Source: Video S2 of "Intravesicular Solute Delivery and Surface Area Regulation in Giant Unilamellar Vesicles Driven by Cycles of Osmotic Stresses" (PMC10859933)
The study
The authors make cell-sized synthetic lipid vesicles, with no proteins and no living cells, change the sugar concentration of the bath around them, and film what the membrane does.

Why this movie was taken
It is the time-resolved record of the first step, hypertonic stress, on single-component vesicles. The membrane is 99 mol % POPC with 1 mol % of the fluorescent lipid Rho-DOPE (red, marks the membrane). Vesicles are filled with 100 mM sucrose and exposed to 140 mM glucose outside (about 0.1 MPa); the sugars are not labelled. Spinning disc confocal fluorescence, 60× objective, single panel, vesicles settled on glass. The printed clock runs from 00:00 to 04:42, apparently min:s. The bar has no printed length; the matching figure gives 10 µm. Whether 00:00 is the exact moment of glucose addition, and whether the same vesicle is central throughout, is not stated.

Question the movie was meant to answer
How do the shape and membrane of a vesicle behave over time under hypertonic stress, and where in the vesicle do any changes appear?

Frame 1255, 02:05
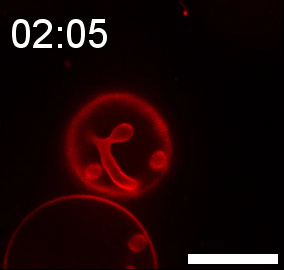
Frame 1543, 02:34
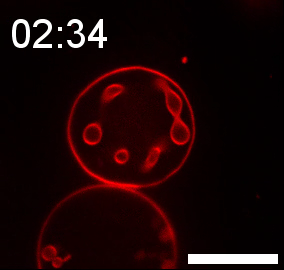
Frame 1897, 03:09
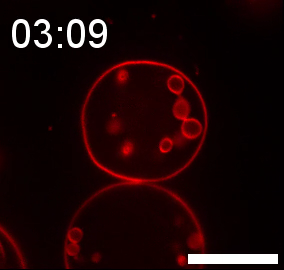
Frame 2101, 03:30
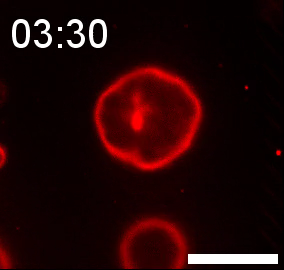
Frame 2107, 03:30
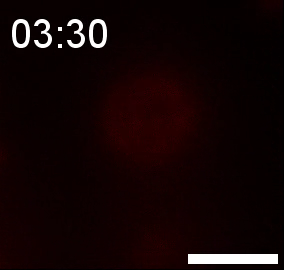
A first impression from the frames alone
Bead size fits conserved tube area and volume better than conserved mean curvature. Seen (from the notes): tubes 1.3-1.5 µm wide are followed by beads mostly near 2 µm wide, a ratio of about 1.4-1.5. Geometry: a cylinder converting to spheres at fixed area and enclosed volume gives a radius ratio of 1.5, while cylinders and spheres of equal mean curvature give a ratio of 2. Inference: trapped fluid, not only preferred curvature, may set pearl size, so exchange with the bath through necks would be slow on the one-minute scale. This also predicts that a chain is about one third shorter than its parent tube. Blur and mixed bead sizes make the ratio provisional.

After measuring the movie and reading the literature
Membrane beads are about 1.5 times tube width
In one chain in one shrinking vesicle, beads are roughly one and a half times as wide as the tubes seen earlier, which would fit a tube that kept its membrane and fluid, but whether the fluid was trapped was not tested.

What would settle this claim could not be run: 3D volume of one arm, its length before and after, and dye exchange with the bath. What follows is size evidence from one vesicle and one chain of three beads.

When the vesicle is deflated, membrane folds inward as arms filled with bath solution. These go from small clustered beads, to smooth tubes, to strings of larger beads. A tube that keeps its membrane and fluid should give beads 1.5 times its radius; one that keeps its mean curvature should give beads twice its radius.

The ratio is near 1.5, with limits. In six of eight stretches the tube walls lie about 11 px apart. The three chain beads have radii of 7.8-9.3 px. Corrected for blur the mean ratio is 1.47-1.50 (1.36-1.60), and volume per area matches within about 2%. Two of the three beads formed from tube; they alone give about 1.36 and 1.49. Other choices shift the average between 1.3 and 1.6. One tapering stretch of the same arm (frame 1436) gives 1.7-2.0, and a discarded detector gave 1.61-2.04, so 2 is disfavoured, not excluded. The legend's 20 µm bar doubles the reader's sizes: tubes near 2.8 µm, chain beads near 4.1 µm wide.

Trapped fluid is an inference, and several measurements weigh against it as the setter of bead size. One terminal bulb had its final size while the rest of its arm was still a tube. In the one frame with a usable neck (1431), bulb plus neck (23.8 px) nearly equals twice the tube (22.6 px), as a curvature-governed shape would. Volume per area was lower in the first beads (2.5 versus 3.1 px). Lipid exchanges between buds and mother. Late necks look too narrow to keep the same curvature, so either volume was kept or preferred curvature rose by about a third; glucose is added to the well, so a drift is plausible.

The paper describes pearled-tube shapes and attributes bud size to spontaneous curvature, without comparing tubes with beads. It reports bud fluid isolation in Step 2 but calls Step 1 buds contiguous with the bath. The nearest published case opened gives a ratio near 2.3, read as one shared curvature. None of the two other movies opened repeats the transition.

Verdict: an approximate ratio in one chain; its cause is undecided.

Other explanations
1. Preferred curvature rises by about a third while the lumen exchanges freely (30%). For: glucose is added to the well (Methods), so asymmetry may drift; in frame 1431 tube, neck and bulb fit one mean curvature within about 5%. Against: equal V/A would be coincidence. Not tested.
2. Fixed mean curvature (ratio 2, less with finite necks) (10-15%). For: the frame 1431 match; frame 1436 pairing gives 1.7-2.0. Against: with the six-stretch tube width, late necks would have to be about 6-7 px wide, and late necks look unresolved by eye; late necks were not measured.
3. Measurement mix (10-15%): tubes cut off mid-plane, tapering, beads not matched to parent tubes, 9% fit disagreement; averages run from 1.3 to 1.6 and single pairings to 2.0.
4. Fusion and lipid exchange with the mother set bead size. For: early beads merge; the paper says some invaginations fuse and widen. Not separable in one plane.

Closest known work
Nearest: PMC6465328 (opened by passages), a review of osmotically deflated GUVs with coexisting necklace-like and cylindrical tubes that convert through unduloids. Same: beads and tubes resolved in one vesicle. Differs: 1/(2Rcy)=1.82 and 1/Rss=1.56 per µm, so Rss/Rcy is about 2.3 (my arithmetic), with 13-19% uncertainties, read as one spontaneous curvature. Left as new: a time-resolved tube-to-bead ratio near 1.5 in one POPC chain.
PMC6081385 (opened by passages): deflated GUVs with inward nanotubes below 200 nm whose interior is freely reached by outside dye. Same: inward, bath-filled tubes. Differs: unresolved tubes, no bead sizes. Its open lumen weighs against assuming trapped fluid.
PMC10784401 (abstract only): theory of multispheres with closed necks in two-phase vesicles.
PMC10859933 is the source paper (opened).
No paper found in 8 searches of open-access titles and abstracts reports a 1.5 ratio for this conversion; the geometry is elementary.

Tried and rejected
Peak-picking widths chose noise peaks and gave ratios of 1.61-2.04; dropped as a method, reported here because they go against the reading. Two-wall fits misplace walls at tight necks (1451, 1491) and near other membranes (1961), seen in the a check overlay, so only the frame 1431 neck is used. Ring fits that locked onto the wrong feature (radius below 4 px) were dropped. Length shortening: not testable, the tube end leaves focus. Arm volume from focus sweeps: not attempted, z steps unknown. Repeats in S1 and S6: no tube-to-bead transition. A 10 µm bar: wrong, the legend gives 20 µm.

